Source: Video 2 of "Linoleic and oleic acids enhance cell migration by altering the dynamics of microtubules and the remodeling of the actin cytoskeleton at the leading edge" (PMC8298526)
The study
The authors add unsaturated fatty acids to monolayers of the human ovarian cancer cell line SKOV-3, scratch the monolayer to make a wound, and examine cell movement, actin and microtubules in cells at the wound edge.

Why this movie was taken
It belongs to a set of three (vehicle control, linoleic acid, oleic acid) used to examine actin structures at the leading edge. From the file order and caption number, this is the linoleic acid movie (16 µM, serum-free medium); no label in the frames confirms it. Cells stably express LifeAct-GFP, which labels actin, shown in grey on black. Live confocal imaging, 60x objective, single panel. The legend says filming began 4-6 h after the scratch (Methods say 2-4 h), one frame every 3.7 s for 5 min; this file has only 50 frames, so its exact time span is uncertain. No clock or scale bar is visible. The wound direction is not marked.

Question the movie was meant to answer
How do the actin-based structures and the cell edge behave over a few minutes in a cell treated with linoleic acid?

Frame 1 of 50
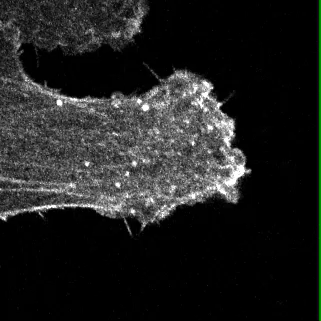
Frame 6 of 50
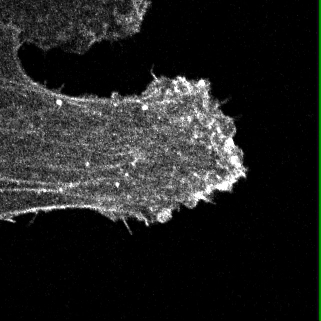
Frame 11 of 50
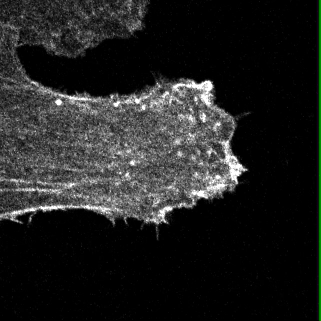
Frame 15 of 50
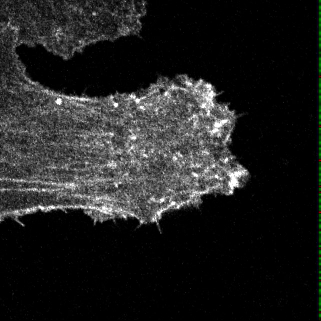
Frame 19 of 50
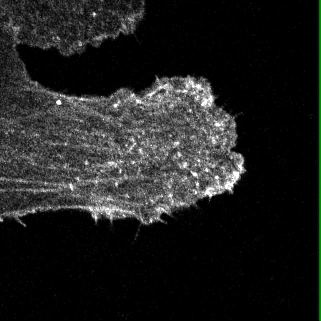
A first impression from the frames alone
Dense F-actin alternates between front face and lower flank, perhaps as a wave running along the edge. The brightest LifeAct zone seems to change place in order. It sits at the front face and corner in frames 1-6 and on the lower flank in 8-10. It returns to the front lobe and corner in 13-17 and to the corner's lower edge in 19-20. It is then on the front face in 22-29, the lower flank in 30-38 and the front face again in 39-45. The notes call this shifting sites, but the order suggests a repeat: front face, corner, flank, restart. Lateral actin and protrusion waves, or competition for a limited actin or Arp2/3 pool, are known in other cells and could produce it. Only about three passes are visible, the interval seems to lengthen, and both sites are bright in frames 30-31 and 39-41, so true periodicity is inference.

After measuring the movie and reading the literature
Edge actin patches shift without proven rhythm
In one migrating ovarian cancer cell the brightest actin moves among the tip, lower side and front, but the two sides do not trade off and no rhythm or single travelling wave can be shown; separately cycling patches of the cell edge explain it adequately.

The question was whether dense F-actin at the end of this arm alternates between front face and lower flank, perhaps as a wave along the edge. Two tests the claim needs came out against it: there is no anticorrelation and no significant period. A third, perturbing Rac or Arp2/3 or adding a membrane marker, cannot be run here.

What is seen, in one cell: the brightest edge actin does move. With bleaching divided out, the lower flank leads in 10 of 50 frames, in three episodes (5-7, 17-19, 31-37 with gaps); the corner leads most of the first half; the front face leads in 25-30 and 38-50. The reader's outline is right, but several of its 'front' and 'flank' frames are corner.

The two sides do not trade off. They correlate positively in 5 of 5 window choices (+0.22 to +0.44), and 0 of 5 show a significant period. A negative correlation appears only when the perimeter mean is held constant.

The edge itself has diagonal stripes. A fan slides up the front face in frames 16-28 and another down the flank in 24-37; opposite directions do not suit a single circulating wave. A direction statistic supports spreading away from the corner in both moving cells. It is carried by a few events: a segment test gives p=0.20 in this cell (0.047 in oleic acid), and by count only 5 of 13 protrusions here and 5 of 16 in oleic acid move outward. I do not claim divergence.

I also tested whether bright actin marks retraction. The oleic acid cell fits (13 of 14 retractions brighten, 3 of 15 protrusions). This cell does not separate them (7 of 11 against 9 of 14), the control reverses, and a lab-fixed band gives the opposite sign in every cell where retraction brightened the edge band. For this movie that remains an impression from the flank fan.

The simplest account is local lamellipodial patches cycling separately (inferred). Rac, Arp2/3, folding and treatment effects are untested, with one cell per condition.

The paper measures rearward actin waves by radial kymographs and shows these cells as overlays in Fig. 4a. Figs 3, 4, 5 and supplements S2 and S4 show no analysis along the edge. The nearest opened paper, PMC3914813, already describes transient protrusions in all directions and lateral bulges in many cell types. Only cell line and treatment would be new.

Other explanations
1. One repeating wave front face -> corner -> flank -> restart: about 5%. For: three flank episodes, about 12-15 frames apart. Against: the two best-seen protrusions move in opposite directions along the edge; 0 of 5 period tests significant; upper-side actin not directional.
2. Competition for a limited actin or Arp2/3 pool: about 5%. For: negative r only with perimeter-mean normalisation. Against: r positive in 5 of 5 window choices; mean cortical actin varies 1.19-1.56 of interior. No perturbation, so not excluded.
3. Lateral protrusion waves that start near the corner and diverge: about 15%. For: D statistic on both sides in 2 of 2 moving cells, two clear events by eye; greater outward than inward mass in LA at three thresholds (1301 against 824, 987 against 455, 809 against 306). Against: LA sign-flip p=0.20, opposite signs in the two halves of the movie (upper +36 then -16; lower -11 then +50), outward events no more than about half in LA and 5 of 16 in OA.
4. Bleaching: excluded as the cause of site changes by interior normalisation. Focus or thickness may add to brightness; cannot be tested here.

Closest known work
PMC3914813 (passages opened), nearest: protrusions that repeatedly appear and retract in all directions; cites Doebereiner 2006 for lateral waves and Machacek & Danuser for random bulges splitting and travelling laterally (V-state) in many cell types. Same: local transient protrusions, some sliding along the edge. Differs: modelling paper, other cells. What is left as new is only the cell line and treatment. The two cited primary papers were not opened.
PMC3305346 (passages opened): Dictyostelium protrusions travel from front to back on roughly alternating sides. Differs: amoeba; alternation is not shown here.
PMC7380942 (passages opened): MDA-MB-231 Rac1/RhoA oscillations and protrusion-retraction cycles at the front. Differs: GTPase activity, front to rear.
PMC6705860 (abstract only): two actin waves and zigzag crawling in microglia.
PMC3542403 (traveling actin waves review): not available.

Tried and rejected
Divergence from the corner as a finding: the D test favours it, event counts and segment sign-flip do not. Brightening on retraction as the explanation in LA: pooled edge-band test favours it (p=0.016, the smallest value 60 null shifts allow), event counts and fixed band do not. Perimeter-mean normalisation: forces negative correlation. Polar unrolling, replaced by arc length at three thresholds. Speeds not claimed: frame interval (185 s or 5 min in total) and pixel size uncertain. Connected-component events merge neighbours, so counts are approximate. Control edge glitches near frame 14 were median-filtered in later tests.

